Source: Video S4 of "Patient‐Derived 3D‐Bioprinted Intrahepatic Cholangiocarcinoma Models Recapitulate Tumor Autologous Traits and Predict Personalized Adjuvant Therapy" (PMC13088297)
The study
The authors isolate primary cells from surgically removed human intrahepatic cholangiocarcinoma (a bile duct cancer of the liver), print them in a light-cured hydrogel of 6.5% GelMA and 0.5% HAMA, without Matrigel, culture the constructs, and compare them with the original tumours in histology, sequencing and drug tests.

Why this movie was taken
It is part of the bright-field description of the printed cultures. The text cites Videos S4 to S8 with the sample from patient ICC29, so this is probably ICC29, but the caption does not say so. No drug treatment is mentioned for it. Single greyscale panel, apparently transmitted light with no fluorescent marker. Culture day, magnification, scale and frame interval are not given, and no clock or scale bar is visible in the frames supplied. It is not stated whether the movie is a time-lapse or a live view with the focus being moved; changes in sharpness may be focus changes.

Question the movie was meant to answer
What form and internal structure do the patient-derived cells have in the printed hydrogel?

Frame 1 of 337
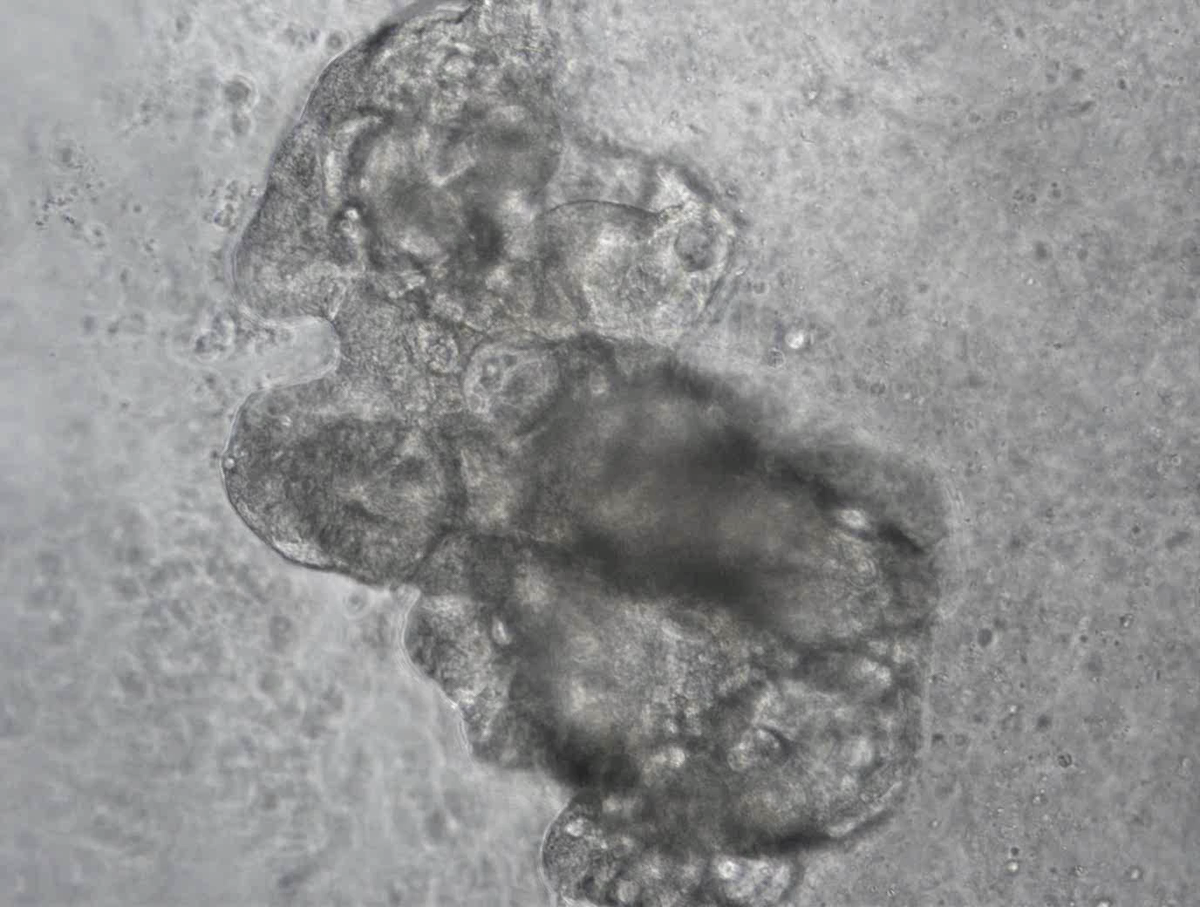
The tumour cells here are malignant relatives of cholangiocytes, the epithelial cells that line bile ducts. Normal cholangiocytes join by tight and adherens junctions, point their apical face toward a lumen, and adjust the composition of the bile that hepatocytes produce (PMC10229055); well-differentiated cholangiocarcinoma keeps part of that programme and forms irregular glands. In this printed gel, GelMA offers gelatin-derived adhesion and protease-cleavage sites and HAMA offers hyaluronan, which CD44 can bind, so cells can attach and remodel their surroundings without Matrigel. The movie asks what architecture the patient's cells build there.

At the start, the cells already form one large, cohesive, multilobed structure that runs out of the field at both ends, rather than scattered single cells. Its lobes have smooth, continuous borders separated by a deep rounded cleft, as expected if cell–cell adhesion holds an epithelial sheet together while it buds or folds, or if neighbouring clusters have fused; one frame cannot separate these. Curved walls enclose paler rounded compartments inside several lobes, probably cysts or gland-like lumens, though overlapping lobes could look similar. A small oval one, where the paler tissue meets the dense centre, holds a few round bodies. The centre transmits little light, which fits thick, stacked tissue or retained material and does not by itself show necrosis. Small round bodies in the surrounding gel may be single cells or debris. Without a marker, neither cell identity nor polarity can be confirmed.

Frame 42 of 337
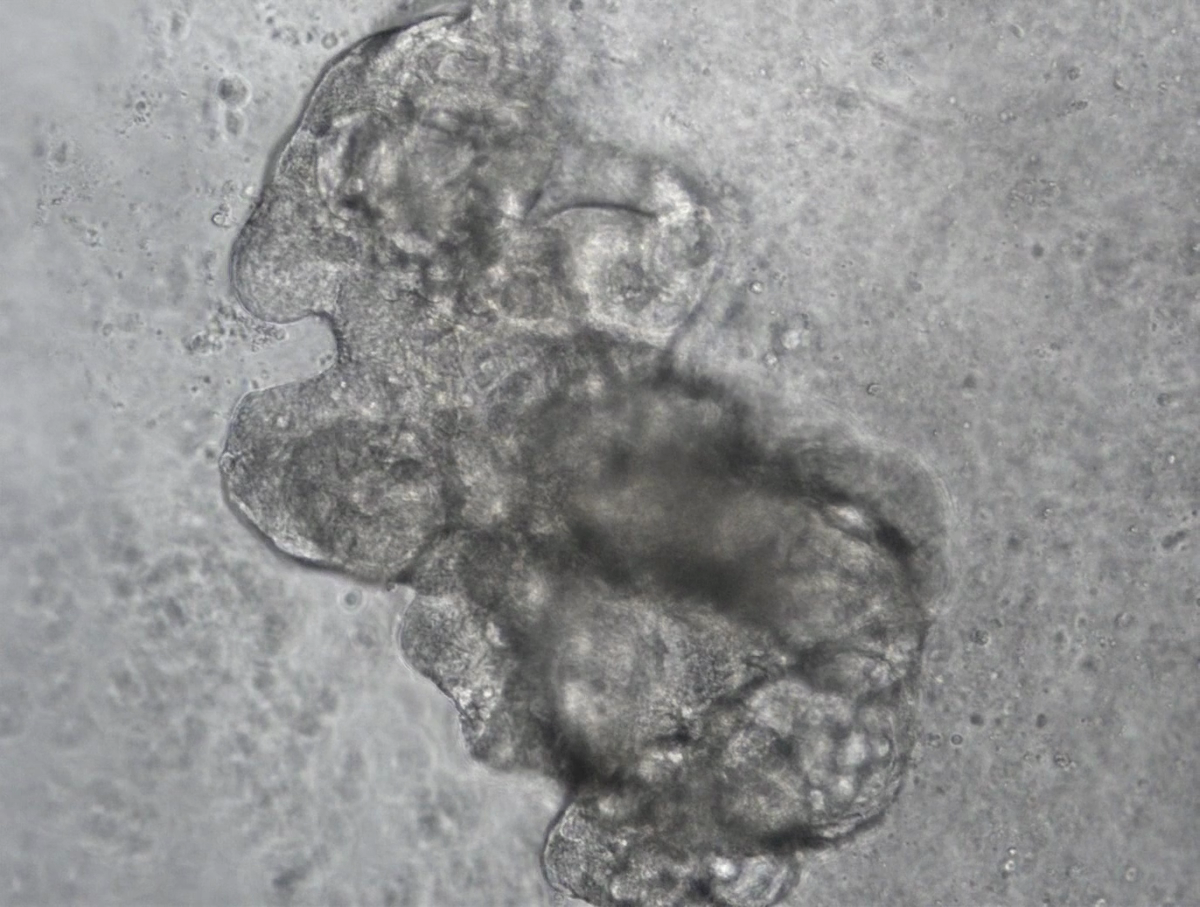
The tumour tissue keeps its form over this interval. It looks unchanged until about frame 30, then its internal detail and the surrounding gel particles change sharpness together. That points to a new focal depth rather than cells moving, so this stretch works as a look through the tissue's depth.

The new plane shows an epithelium organised in three dimensions. The cleft between the two lobes stays open with a smooth rim, so it is a real fold or gap with some depth. The arched wall of the upper side lobe also persists, which favours an enclosed, cyst-like compartment over a chance overlap. The small oval compartment at the junction with the dense mass fades, so it probably lies mainly at the first depth, while another small round one comes into view beside the side lobe. In the lower lobe, a cluster of pale, rounded compartments appears; these could be small lumens, vacuoles or swollen cells, and mucin cannot be identified without staining. The core stays opaque at both depths, consistent with thick tissue or retained contents.

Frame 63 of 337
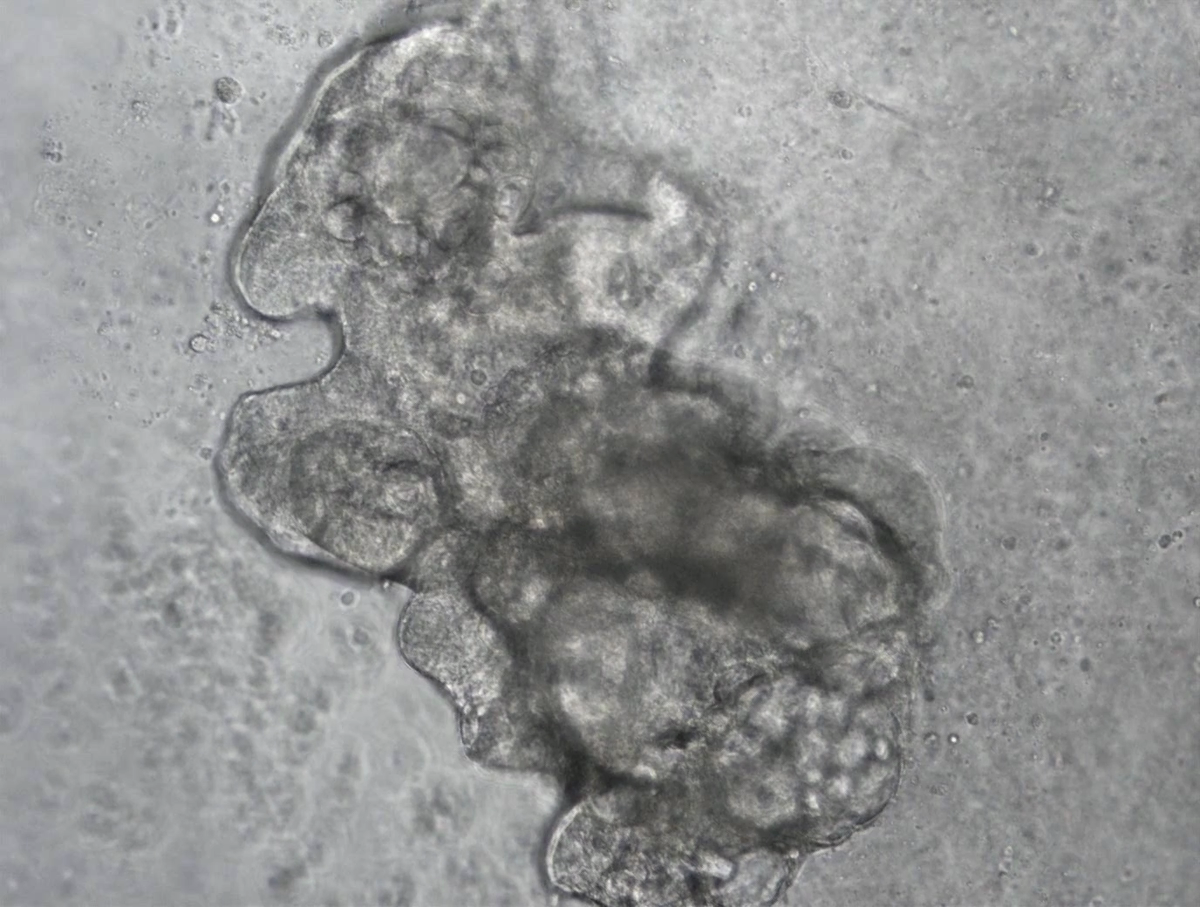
The tumour tissue holds its shape while the focus moves on in small steps, with the largest step at the end. Internal detail and the surrounding gel particles shift sharpness together, so this is again a new depth, with no growth or contraction visible.

At this level the lobes differ inside. The lobe below the cleft shows a rounded inner boundary set within a finely granular outer layer. This fits an epithelial wall around a packed lumen, or a solid nest of cells against a sheet, since its interior is textured rather than clear. In the lower lobe, the pale compartments are sharper and more numerous, separated by thin partitions. They span some depth, probably as many small lumens or vacuolated cells. In cultured colorectal glands, several back-to-back lumens form when cell division and apical faces lose their alignment, giving cribriform architecture (PMC5226489). In the upper lobe, small round bodies border a paler area, perhaps cells at a cavity's edge. The side lobe's arch now looks flatter and more like a fold or septum, weakening my earlier closed-cyst reading.

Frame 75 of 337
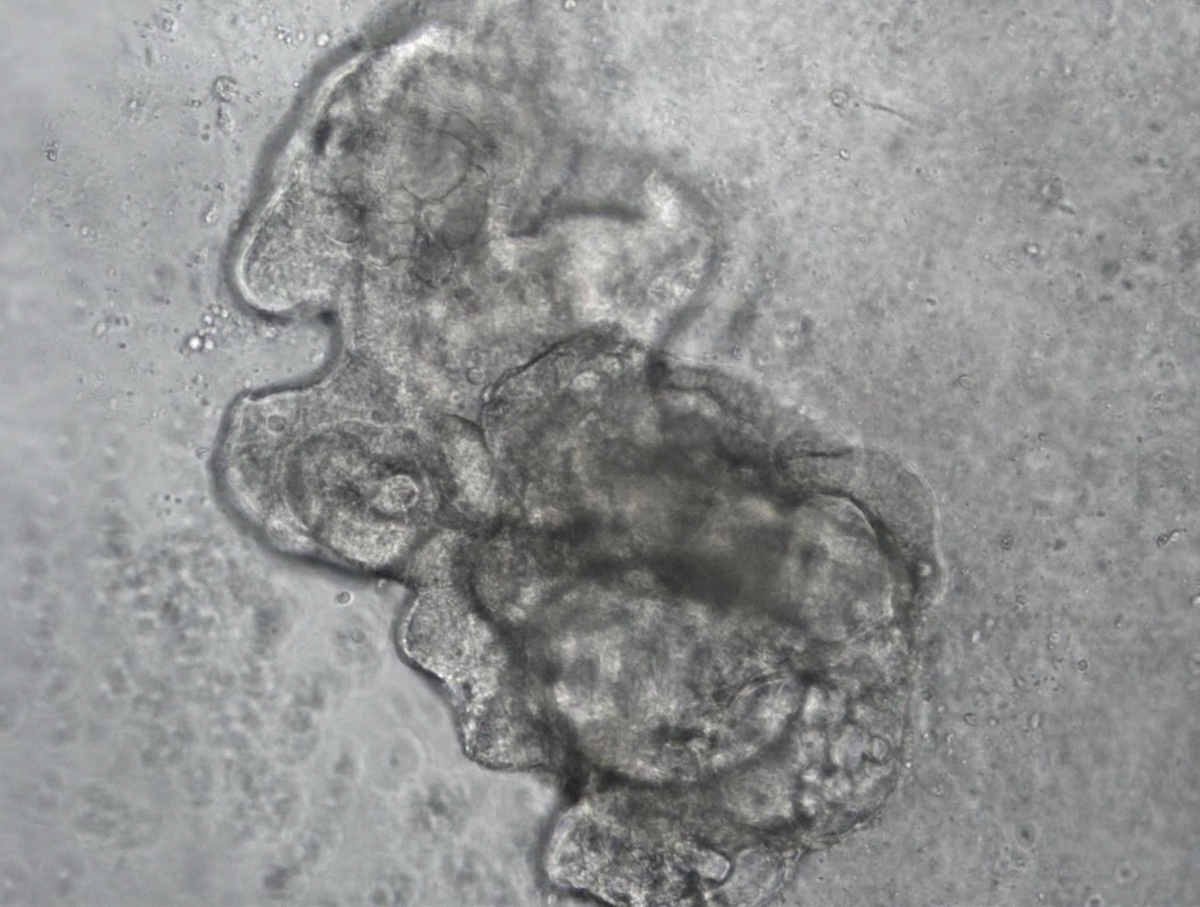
The tumour epithelium still does not grow or move; the focus passes steadily to another depth, blurring the outer rim while inner walls sharpen.

The dense core now shows its own thin, continuous edge where it meets the paler upper tissue. It is therefore probably a separate rounded lobe or fold lying over or under its neighbour, and some of the darkness comes from stacked layers. In the upper lobe, the round bodies I took for cells at a cavity's edge now look more like thin-walled compartments pressed together with shared partitions, as in the lower lobe. Small cysts or swollen, vacuolated cells would both fit; fluid secretion into closed spaces could produce the former, but no filling is seen here. Below the cleft, a small, sharply ringed body sits inside the larger rounded boundary. This nested arrangement suggests a vacuole, a small lumen or a shed cell within a partly filled gland, rather than a uniform solid nest.

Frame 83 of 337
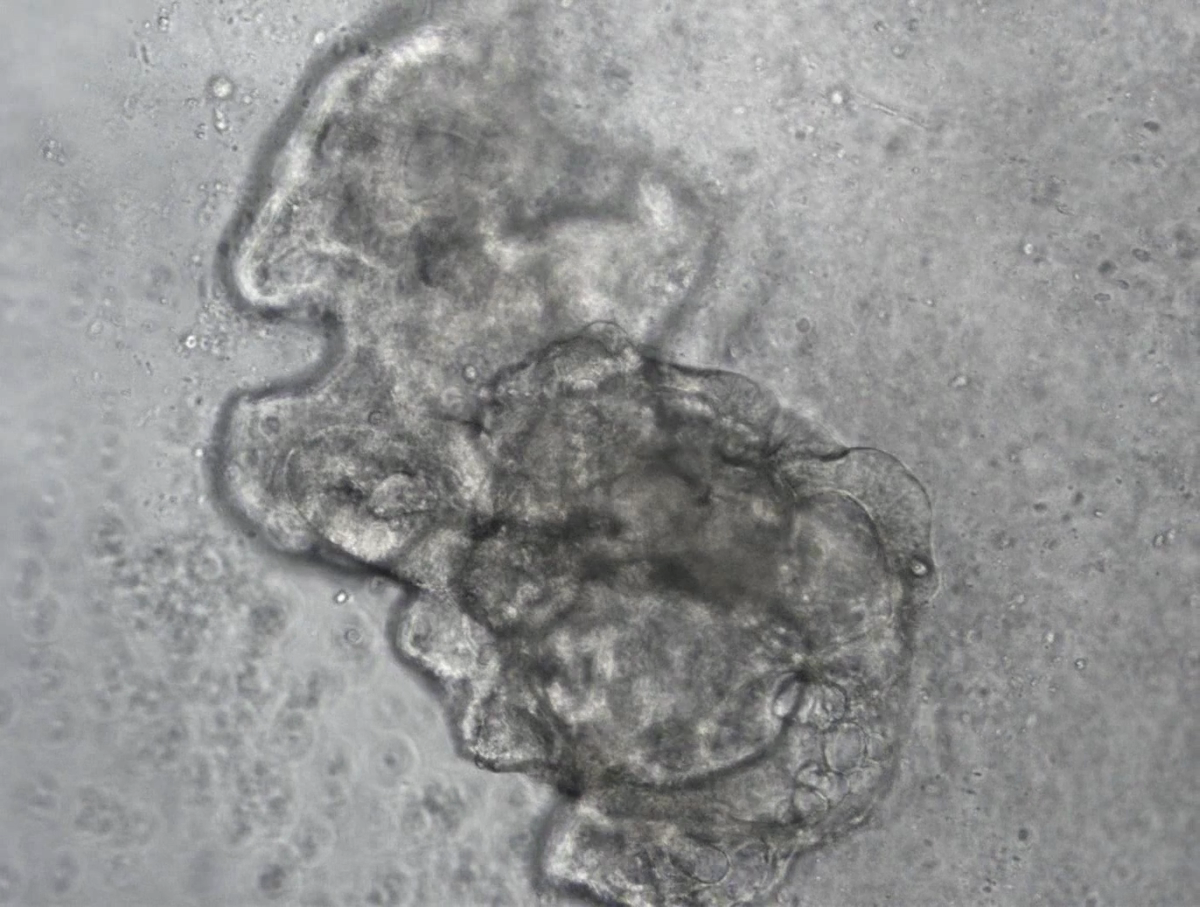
The tumour tissue stays still while the focus moves on, and its parts separate by depth. The upper lobe and its thin-walled compartments blur as the margin of the dense lower mass sharpens. This strengthens the view that the lower mass is a separate lobe or fold at another level, joined to its paler neighbour. The ringed body below the cleft does not vanish but changes from a neat ring to an uneven, tapered outline. It therefore has some depth and an irregular form, as a small lumen or a group of shed cells might; whether it continues as a duct is not shown.

On the far flank of the lower mass, a thin, smooth wall bulges outward over a second curved boundary. An epithelium stretched over fluid would look like this, though a flat fold or a bleb is possible. The nearby pale compartments now resolve as oval, thin-walled chambers, some tapering toward a shared point. Clustered small lumens fit well, perhaps cells arranged around common apical sites; swollen, vacuolated cells remain possible. The core stays opaque, so its contents are still unresolved.

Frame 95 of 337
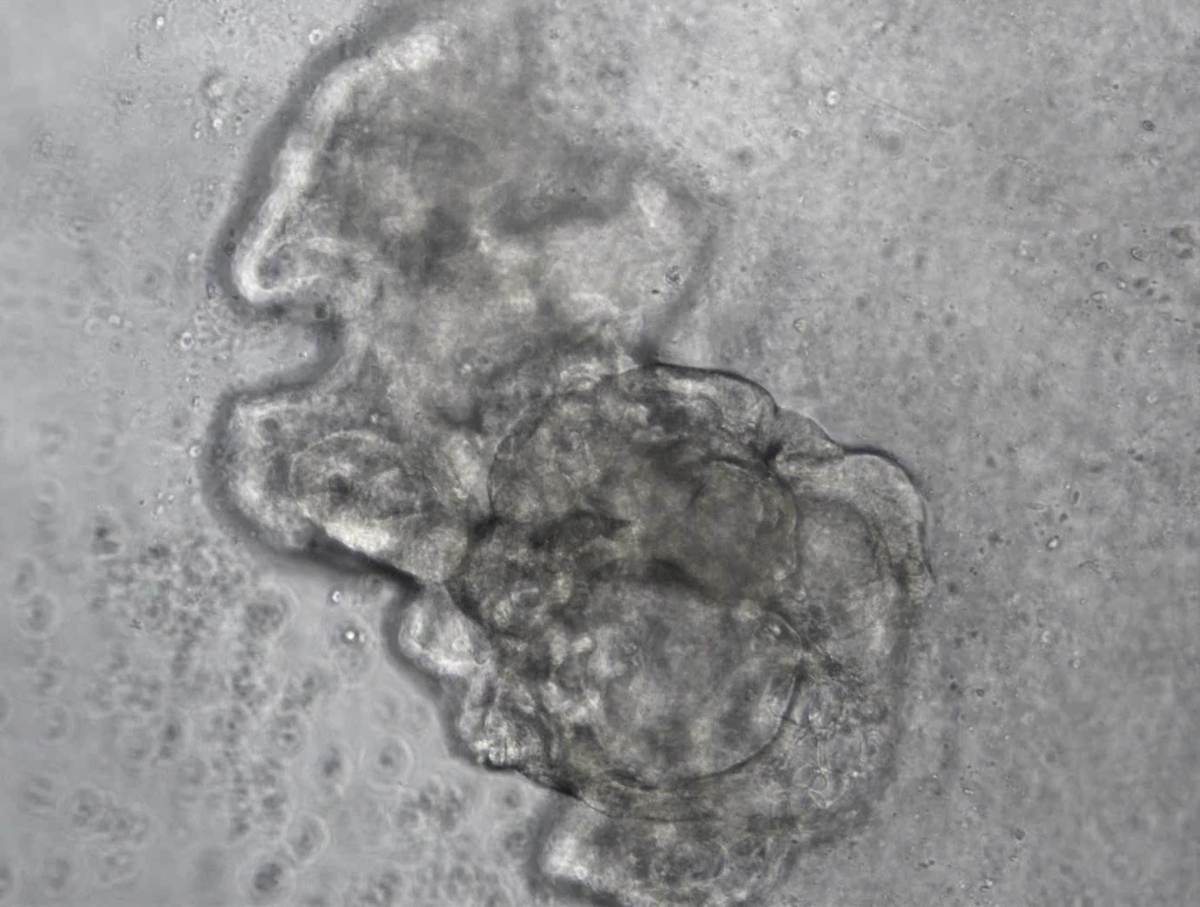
The tumour tissue still shows no growth or movement. Focus drifts slowly, then takes a larger step at the end, and this level shows that the dense lower mass is built from several rounded units rather than being one solid block. A thin, smooth arc now bounds its inner upper side, another closes the dark core on the flank side, and a third rounds off the paler compartment below. Cysts or glands pressed together inside a shared outer wall would look like this, and so would tightly folded epithelium. Much of the core's darkness therefore probably comes from overlapping walls and contents, though dead material cannot be excluded.

The outer flank wall stays thin and scalloped, joining its neighbour at a sharp notch, which supports a real bulging sheet over a bleb. The oval chambers beside it lose their crisp partitions, so they probably form a local cluster at the shallower or deeper level just passed. Fluid filling and apical polarity remain unproven.

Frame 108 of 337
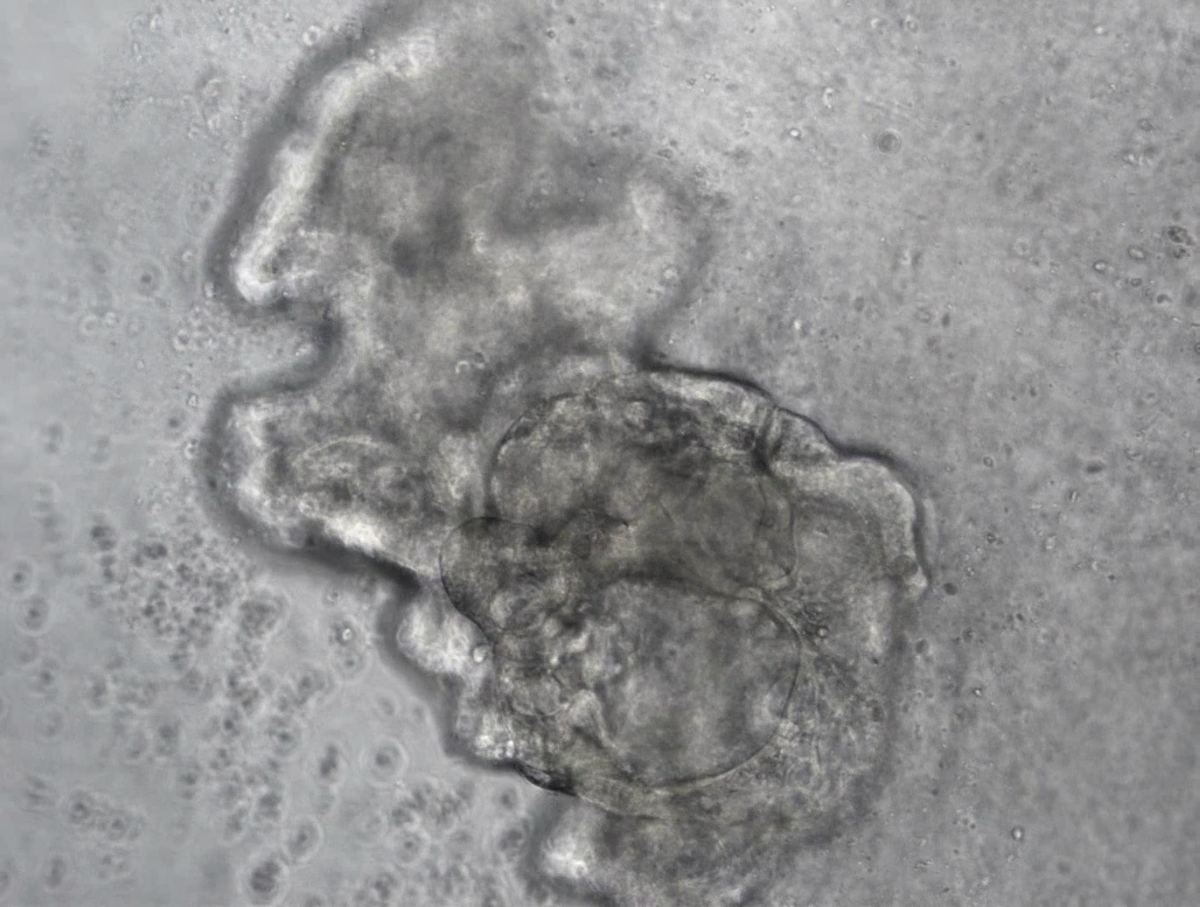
The tumour tissue keeps its shape as the focus steps on, mostly before frame 104, and the dense lower mass now reads more clearly as a cluster of adjoining rounded units. The lowest has a thin wall traceable most of the way around, including the side facing the core, so it is probably a closed cyst or gland. Its mottled interior could be retained material or cells above and below. A smaller lobe with a smooth edge sharpens beside it, toward the cleft side, and could be a bud or a neighbouring cyst pressed in.

The core looks paler and evenly textured here, so some of its earlier darkness came from out-of-focus walls; this weakens the case for a dense dead centre without excluding dead cells. Small round bodies line the inside of the upper unit's arc, perhaps cells or vacuoles in its wall. The flank notch resolves into short parallel creases, suggesting that a flexible sheet pleats where units crowd together, rather than simply meeting at a sharp junction.

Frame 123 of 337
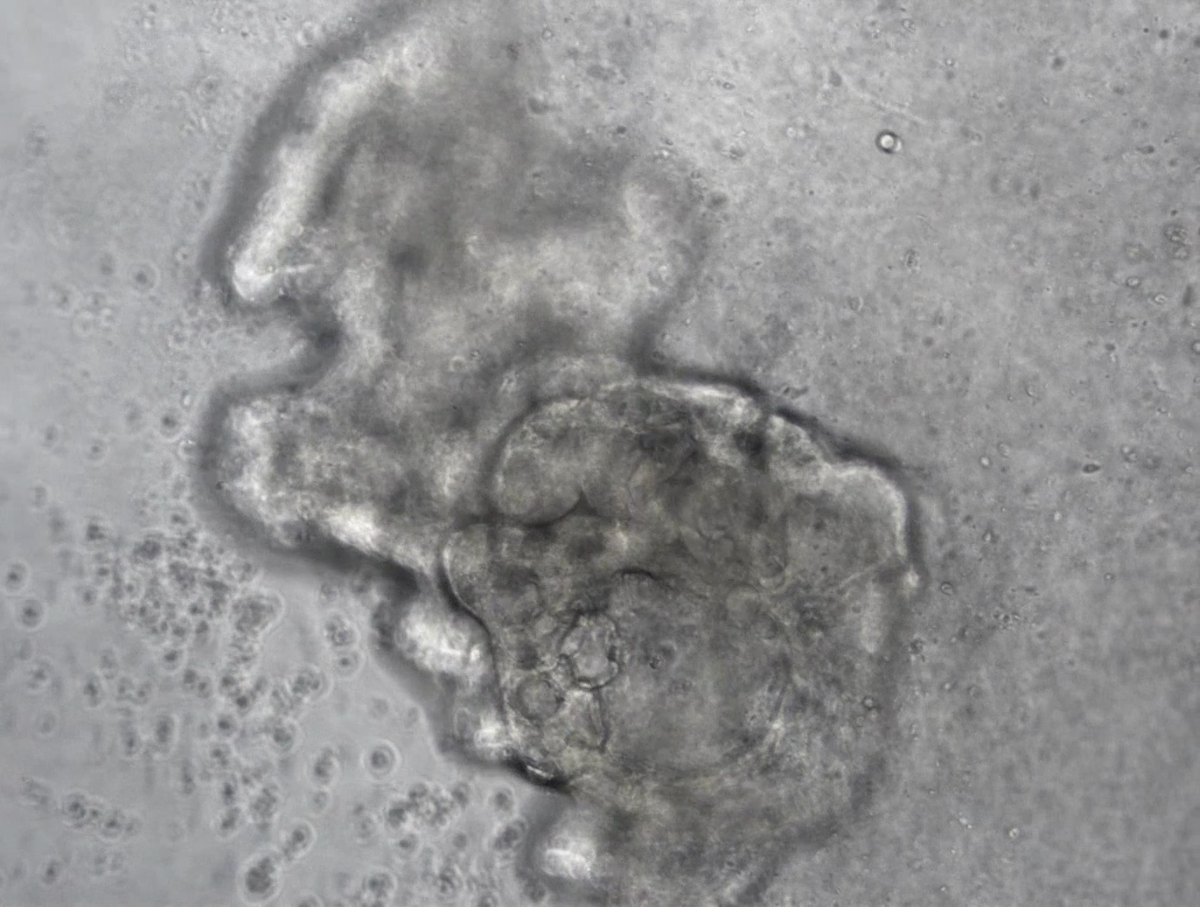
The tumour tissue still shows no movement or growth. As the focus passes steadily deeper or shallower, a nest of small compartments appears beside the large lower cyst. The clearest is ringed by a thick, beaded wall around a paler centre, with a thinner-walled round body and a more angular one next to it. The beading could be small cells around a tiny lumen, which would fit a miniature gland, but a vacuole or a dying cell with blebs could look similar.

The smaller lobe's edge now runs on past this nest toward the outer margin, so I correct my earlier reading: it is probably part of a shared wall enclosing the nest rather than a separate bud or single cyst. Above it, the upper unit's lower border sharpens into two convex curves meeting at a pointed cusp, as expected where rounded epithelial lobes press together or a sheet folds inward. The large cyst's far wall fades, consistent with leaving the level where that curved wall stands most upright.

